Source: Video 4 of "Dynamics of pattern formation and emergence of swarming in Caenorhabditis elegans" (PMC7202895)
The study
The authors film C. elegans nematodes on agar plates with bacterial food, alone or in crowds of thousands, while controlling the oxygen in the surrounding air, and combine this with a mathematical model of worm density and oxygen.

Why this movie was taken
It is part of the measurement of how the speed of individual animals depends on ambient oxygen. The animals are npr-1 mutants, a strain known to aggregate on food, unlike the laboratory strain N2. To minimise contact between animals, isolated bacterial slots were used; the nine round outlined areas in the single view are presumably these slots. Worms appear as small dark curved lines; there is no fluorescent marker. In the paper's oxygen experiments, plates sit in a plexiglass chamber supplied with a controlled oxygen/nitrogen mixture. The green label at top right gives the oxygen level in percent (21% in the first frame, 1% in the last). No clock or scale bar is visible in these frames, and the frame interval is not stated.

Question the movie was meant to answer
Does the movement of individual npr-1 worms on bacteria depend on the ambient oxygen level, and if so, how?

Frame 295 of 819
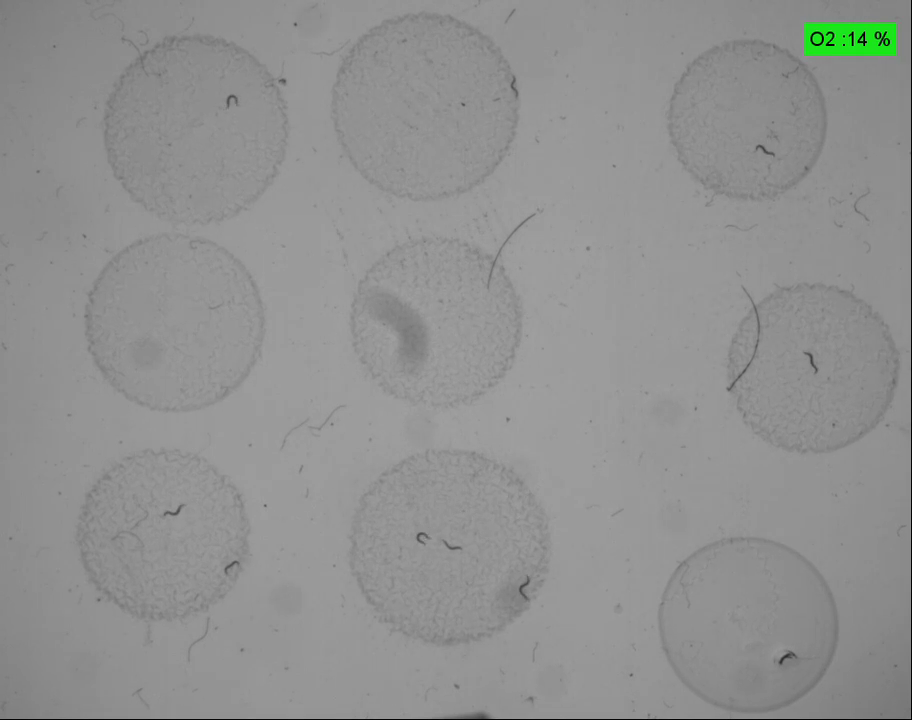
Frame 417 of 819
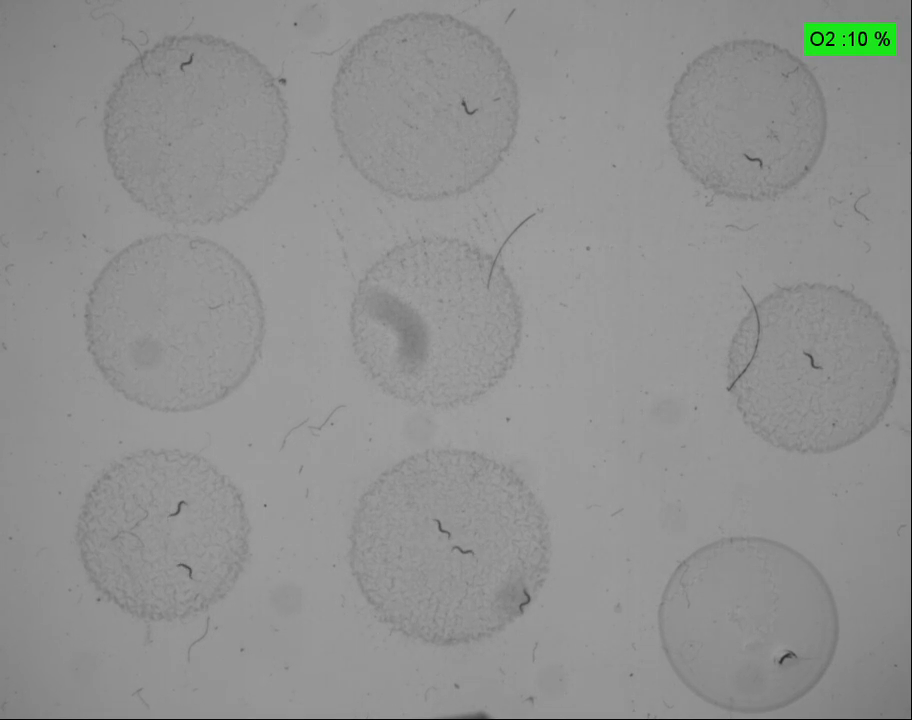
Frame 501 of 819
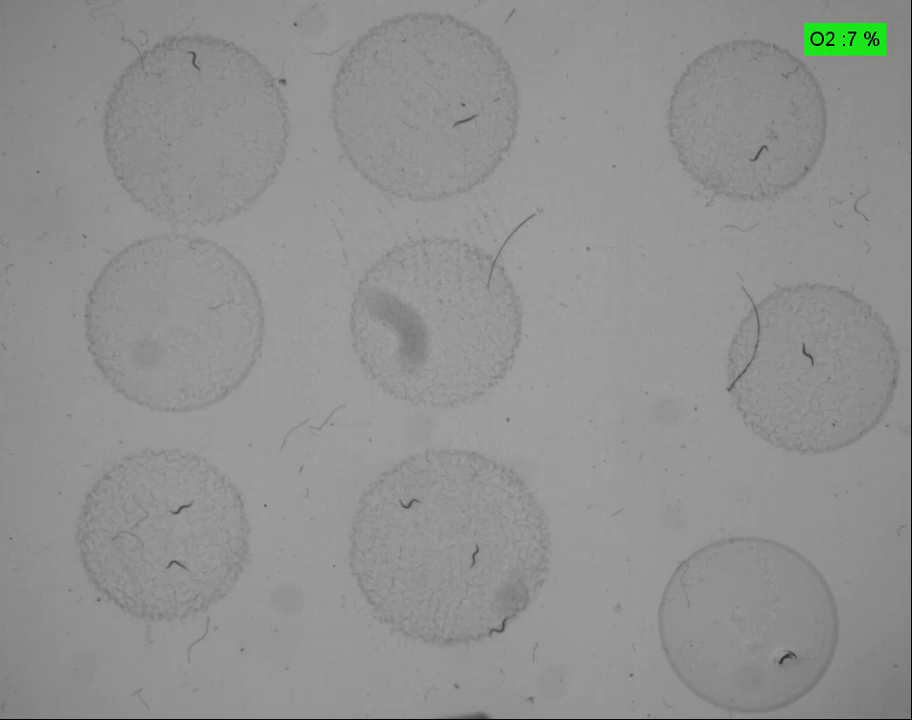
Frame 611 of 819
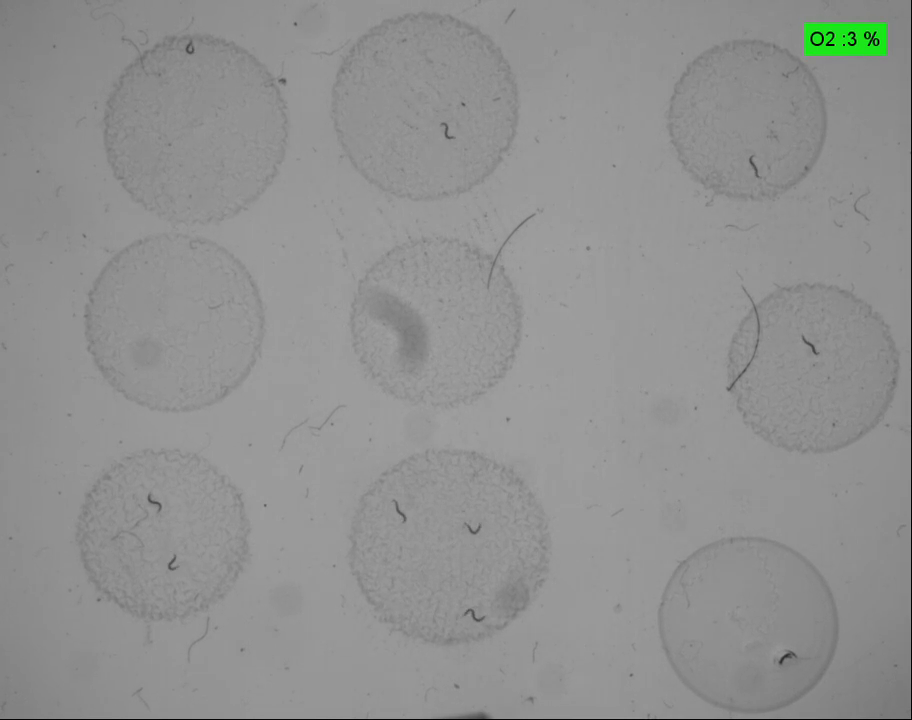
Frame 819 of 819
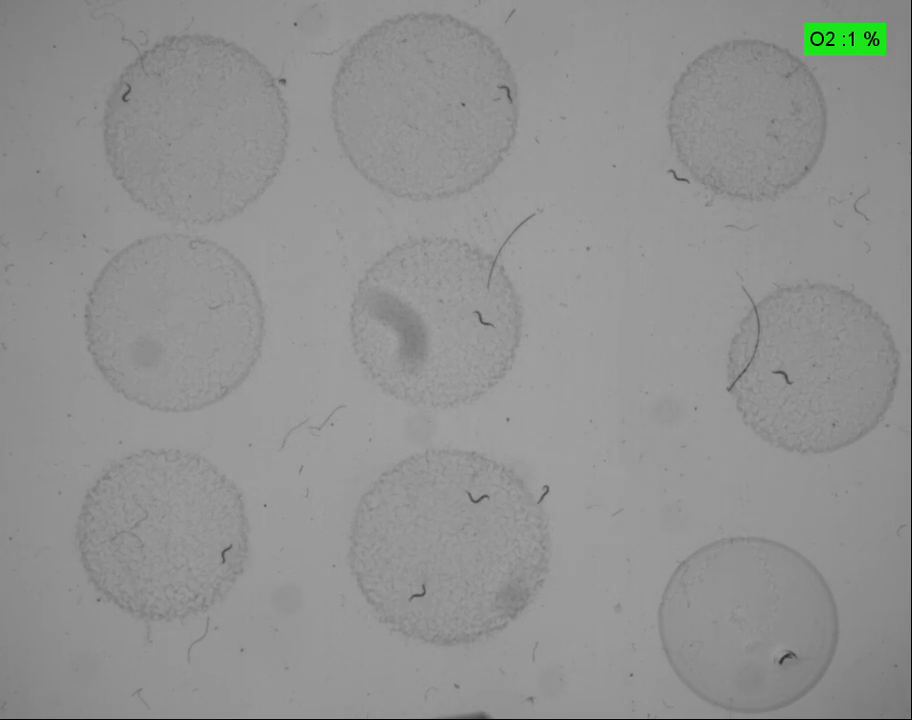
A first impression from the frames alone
Two reawakening worms stay close together while sweeping across the lawn. Seen: the two lower-left animals dwell about two body lengths apart at frames 608-632, then both start moving. In successive sparse samples they are close together at different places: right/lower side at 655, lower-left border at 678, touching at the right border at 702, and left side at 725. They are further apart by 748. The lawn is several body lengths wide and both worms are travelling, so repeated closeness is not simply lingering. Inference: this could be mutual following, trail following, contact-triggered co-activation or repeated chance encounters on a shared border path. The notes say pairs soon part but do not address this repeated co-location. If real, it would be a two-animal precursor of collective movement, here in hypoxia rather than at 21%. It is one pair, noticed after the fact.

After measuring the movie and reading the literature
Two worms only seemed to travel together
Two worms that woke up in low oxygen looked like a travelling pair, but tracking this one pair shows that the sampled stills fell near moments of closeness, that in between they drifted up to four body lengths apart, and that neither retraced the other's path, although a weak link between them is not ruled out.

What counts against my reading comes first. The cause of the pair's behaviour cannot be tested here: there is one pair on one lawn, and the other movie opened shows only crowds. Several measures are also unusual for independent worms. Simulated independent walkers on the same lawn give four such close stills with P=0.003, or 0.013 for any four consecutive of six. Their mean distance is larger (78 versus 58 px, P=0.027). The two worms tended to be on the same side, left or right (r=0.74, P=0.003-0.004), and three of three left turns agreed within two frames.

Still, the pair did not travel together. As oxygen fell from 3% towards 1%, both began to roam. At the first reader's stills they were 26-64 px apart, with a body length near 25 px. In between they separated to 105, 83 and 98 px. Moving four of the sample times by ten to twelve frames doubles the mean distance, from 40 to 76-80 px. The stills fell near the low points of an in-and-out cycle.

Following fails a test that could have found it: synthetic followers overlap the leader's path in 76-90% of frames, the real pair in at most 8%. Close-range alignment, parallel or antiparallel, was not detected, though only 12 steps were available. After four of six close approaches they were well apart ten frames later, after two they were not. Touching is clear only at frames 761 and 765, beyond the reported window. Waking by proximity is not excluded: one worm sped up as the other came within 35 px, but without contact, and a worm on another lawn started at the same time.

The left-right coincidence is weakened by selection after the fact. Scanning axis and window gives P=0.073, though with little power. One of 32 pairs on different lawns, which cannot interact, matched or beat this pair's best-axis correlation in each of three windows. Three slower pairs next door did not show it. Turning at the lawn edge could explain it, but this is inferred: only 8 of 13 turns lay beyond 0.8 of the radius.

The source paper accounts for the waking: npr-1 speed rises steeply below 7% oxygen in Fig. 2b and again in Fig. 6c. I found no pair analysis. The nearest paper opened reports npr-1 taxis towards neighbours in groups. What remains new is an unproven coincidence in one pair. I judge the finding mainly a sampling effect on ordinary hypoxic roaming.

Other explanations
1. Trail or mutual following: 0.02. Against: overlap at most 8% versus 76-90% in the positive control. For: r=0.74.

2. Co-activation or alignment by proximity: 0.06. For: the lower worm accelerates at 641 just as the other is nearest (35 px), and onsets differ by only 8 frames (637, 645). Against: bodies were not touching; a worm alone on another lawn started at 643, and all nine onsets span 613-743. One event, so not excluded.

3. Shared external cue: 0.03. Against: mean vx of the seven other worms versus the pair, -0.05. For: one top-right worm, 0.26.

4. Weak non-contact bias to the same side of the lawn: 0.11. For: P 0.003-0.04 in unscanned tests, matched left turns. Against: scan-corrected P=0.073, low power; 1 of 32 non-interacting pairs equals or beats its best-axis correlation; not seen in three other pairs.

5. Tracking or camera artefact: 0.01.

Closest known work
PMC6522220 (opened, passages): nearest. npr-1 aggregation by cluster-edge reversals, density-dependent speed and taxis to neighbours; no global alignment. Same: npr-1 on food and attraction between animals. Differs: groups, not an isolated pair in hypoxia. Left as new: only an unproven left-right coincidence in one pair.

PMC6379388 (opened, passages): 43 pair collisions gave alignment or anti-alignment; one example pair moved together for at least 620 s, off food on plastic. Here neither polar nor nematic alignment was detected within 40 px (n=12 steps).

PMC10077061 (opened, passages): hypoxia drives food leaving and raises speed; explains activation, not pairing.

PMC10752585 (abstract only): roaming arousal coupled to leaving food.

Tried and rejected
Following: path overlap at most 8% versus 76-90% in controls. Alignment at close range, polar and nematic: none detected, 9-15 steps per bin. Global cue: none. Drift and repeated frames: none found. Surrogates: none of 210 reached the pair's rx, which is against my reading, but they are slower and overlapping. Phase-randomised distance test: mean-distance P=0.021 and four stills P=0.013, also against my reading, but its tracks leave the lawn. Edge-turn claim: my earlier measure took the largest radius within four frames of a turn; at the exact frame it weakens. Scan test: detected a noisy lagged follower only 13.5% of the time.

